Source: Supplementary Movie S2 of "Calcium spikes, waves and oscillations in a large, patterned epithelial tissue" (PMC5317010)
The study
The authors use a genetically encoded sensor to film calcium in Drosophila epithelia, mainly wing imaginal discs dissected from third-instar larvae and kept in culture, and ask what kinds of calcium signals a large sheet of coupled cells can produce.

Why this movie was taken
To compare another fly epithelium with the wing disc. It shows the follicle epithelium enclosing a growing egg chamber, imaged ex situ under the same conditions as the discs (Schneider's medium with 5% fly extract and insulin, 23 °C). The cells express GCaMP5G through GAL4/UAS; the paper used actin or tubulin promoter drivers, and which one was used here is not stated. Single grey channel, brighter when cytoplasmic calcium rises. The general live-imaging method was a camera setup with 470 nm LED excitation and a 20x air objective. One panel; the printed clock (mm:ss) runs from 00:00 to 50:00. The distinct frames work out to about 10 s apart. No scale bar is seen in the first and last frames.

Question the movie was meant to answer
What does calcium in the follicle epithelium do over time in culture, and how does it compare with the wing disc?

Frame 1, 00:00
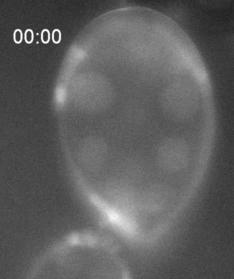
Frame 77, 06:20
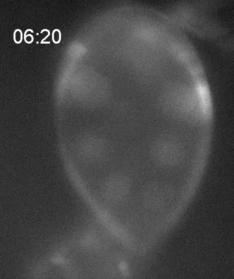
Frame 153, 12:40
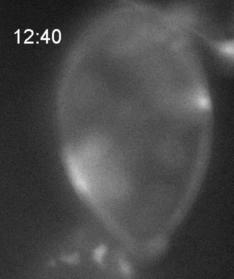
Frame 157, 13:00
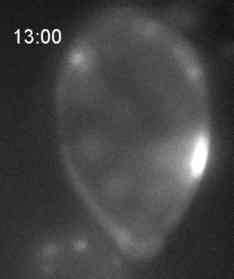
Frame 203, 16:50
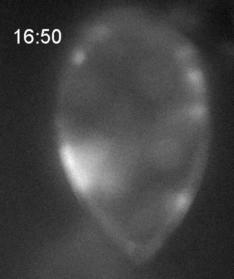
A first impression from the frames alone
Follicle calcium waves mostly travel one way, toward the pointed end. Seen: resolved wave sequences (05:10-06:10, 08:20-08:50, 10:50-11:10, 12:40-13:20, 23:20-23:40) start near the rounded end or shoulders and end at the pointed tip, about 70% of the length in 50 s for the fullest pair. At 28:20 one curved front spans the chamber. Inference: a trigger region or graded excitability exists near the rounded end. Nurse-cell nuclei that grow toward that end and a smaller neighbour at the tip make it probably posterior, so the direction is probably posterior to anterior. The background gives no reason for a polarity. One chamber and one focal plane make this a lead, not a rule.

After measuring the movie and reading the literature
Egg-chamber calcium waves mostly travel one way
In the one cultured fly egg chamber filmed, 30 of 38 tracked calcium waves ran from the rounded end, probably the oocyte end, toward the pointed end in the first 29 minutes; the paper reports the waves, but no direction for them was found.

What cannot be tested comes first: there is one follicle movie, one chamber and one focal plane, with no posterior marker and no perturbation. What follows describes that chamber; the cause is inferred.

Calcium flashes run along the chamber wall, and in the first 29 minutes most that can be followed go the same way. I unrolled each flank from rounded pole (0) to pointed tip (100). Of 38 directed tracks, 30 go toward the tip and 8 away; among brighter events it is 24 of 25. Shuffled frames give equal numbers and never reach the observed excess in 200 trials. A link-free test agrees: the signal is best matched 10, 20 and 30 s later by itself 11-14, 28 and 45 units nearer the tip, in every third of the window. The first reader's sequences are largely as described. Most detected events were too brief to give a direction (85 at the lower threshold).

Several results limit the claim. A wave climbs from the tip at about 16:30, and a spot splits both ways at 23:10, so the tissue is not a one-way valve. Only 5 of 30 toward-tip tracks begin near the pole; 21 begin in the rounded half and 9 beyond it. The likely source is the shoulders, where events are also about twice as frequent as near the tip. The bias is weak at 30-40 minutes and absent at 40-50, while the signal falls by about half and focus moves to the surface, so biology and view cannot be separated there.

The two flanks are only weakly linked in time (p = 0.12, few onsets), which makes a single pacemaker less likely without excluding it. That the rounded end is posterior rests on anatomy: a nucleus-free cap, larger adjacent nuclei and a smaller neighbour at the tip. The axial bias in the central strip argues against a circumferential wave, and corner-strand flashes do not predict waves.

The strongest rival is a chance hot spot. Discs often keep a stable origin within a specimen but differ between specimens, and my disc measurements show biases too.

The paper reports pronounced oscillatory follicle waves; I found no direction for them in the passages, Fig. 1, Fig. S1 or legends looked at. The nearest paper, PMC5256874, describes follicle waves with random starts, spreading through Inx2. What is left as new is a measured direction bias in one chamber: a new case of a known kind.

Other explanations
1. Arbitrary persistent hot spots that happen to lie toward one end, as in discs, where origins are often stable within a disc but vary between discs (Fig. S1G-I). FOR: n = 1 chamber; disc S1 has a persistent index along one pouch line (0.20 and 0.43 in halves at 40 s; the other pouch line -0.01 and 0.43) and S3 has one sign along all three lines tested. AGAINST: both flanks share the bias with weakly linked timing. About 30%.
2. Uneven sensor or layer thickness hides tip-born waves. FOR: T155-GAL4 uniformity not shown. AGAINST: amplitudes are large at 55-85 units, and tip-born waves are visible when they occur. Could bias counts, not the direction of a followed front. About 8% as main cause.
3. Circumferential waves with an oblique front look axial at the rim. FOR: oblique streaks late in the movie. AGAINST: no strong fixed left-right phase; the central strip shows the same axial bias for 30 min. About 5%.
4. Muscle sheath or mechanical trigger. FOR: the bright corner strand flashes 6 times by 25 min. AGAINST: correlation with flanks at most 0.24 in size; flashes lie mostly within about 2 px of the resting rim, but one of 8 sites (left 75) is about 4 px inward, and this cannot exclude a thin sheath. About 2%.
5. Focus, drift or splice artefact: no duplicated frames (smallest frame difference 3.0); shifts are slow compared with waves. Not the early bias, but it may explain the late loss.

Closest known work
Nearest: PMC5256874 (opened). Same: periodic calcium waves passing between follicle cells, Inx2-dependent. Differs: starts in 'a random subset of 1-2 cells', mainly anterior (c306) cells, no preferred axis in the passages read. Its random starts speak against a fixed zone. Left as new: the measured direction bias, 30 of 38 tracks in one chamber.
PMC5317010 (source, opened): the same movie without direction; in discs, regional origins and one-way sweeps, the known kind this belongs to.
PMC8330916 (opened): nurse-cell to follicle-cell calcium coupling through Inx2/Zpg; no axis in the passages read.
PMC8601605 (opened): initiator and standby cells by PLC level in discs; possible mechanism, other tissue.
PMC4302609 (opened): anteroposterior membrane-potential and pH patterns in follicle cells at stages 9-10B; later stages, no waves.
PMC4400597 (not opened, abstract opening): one calcium wave at egg activation; a different event.

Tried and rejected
An automatic drift track and a self-snapping contour were rejected because the contour shrank; hand-placed contours interpolated between four times were used. Weak-threshold counts were not relied on alone, because shuffles also give tracks. Corner-strand triggering, a strong left-right phase lock and a flash clearly outside the epithelium were tested and not found. Disc movies failed as zero-bias controls, since single discs have biases. The neighbouring chamber was not scored because the frame cuts it.

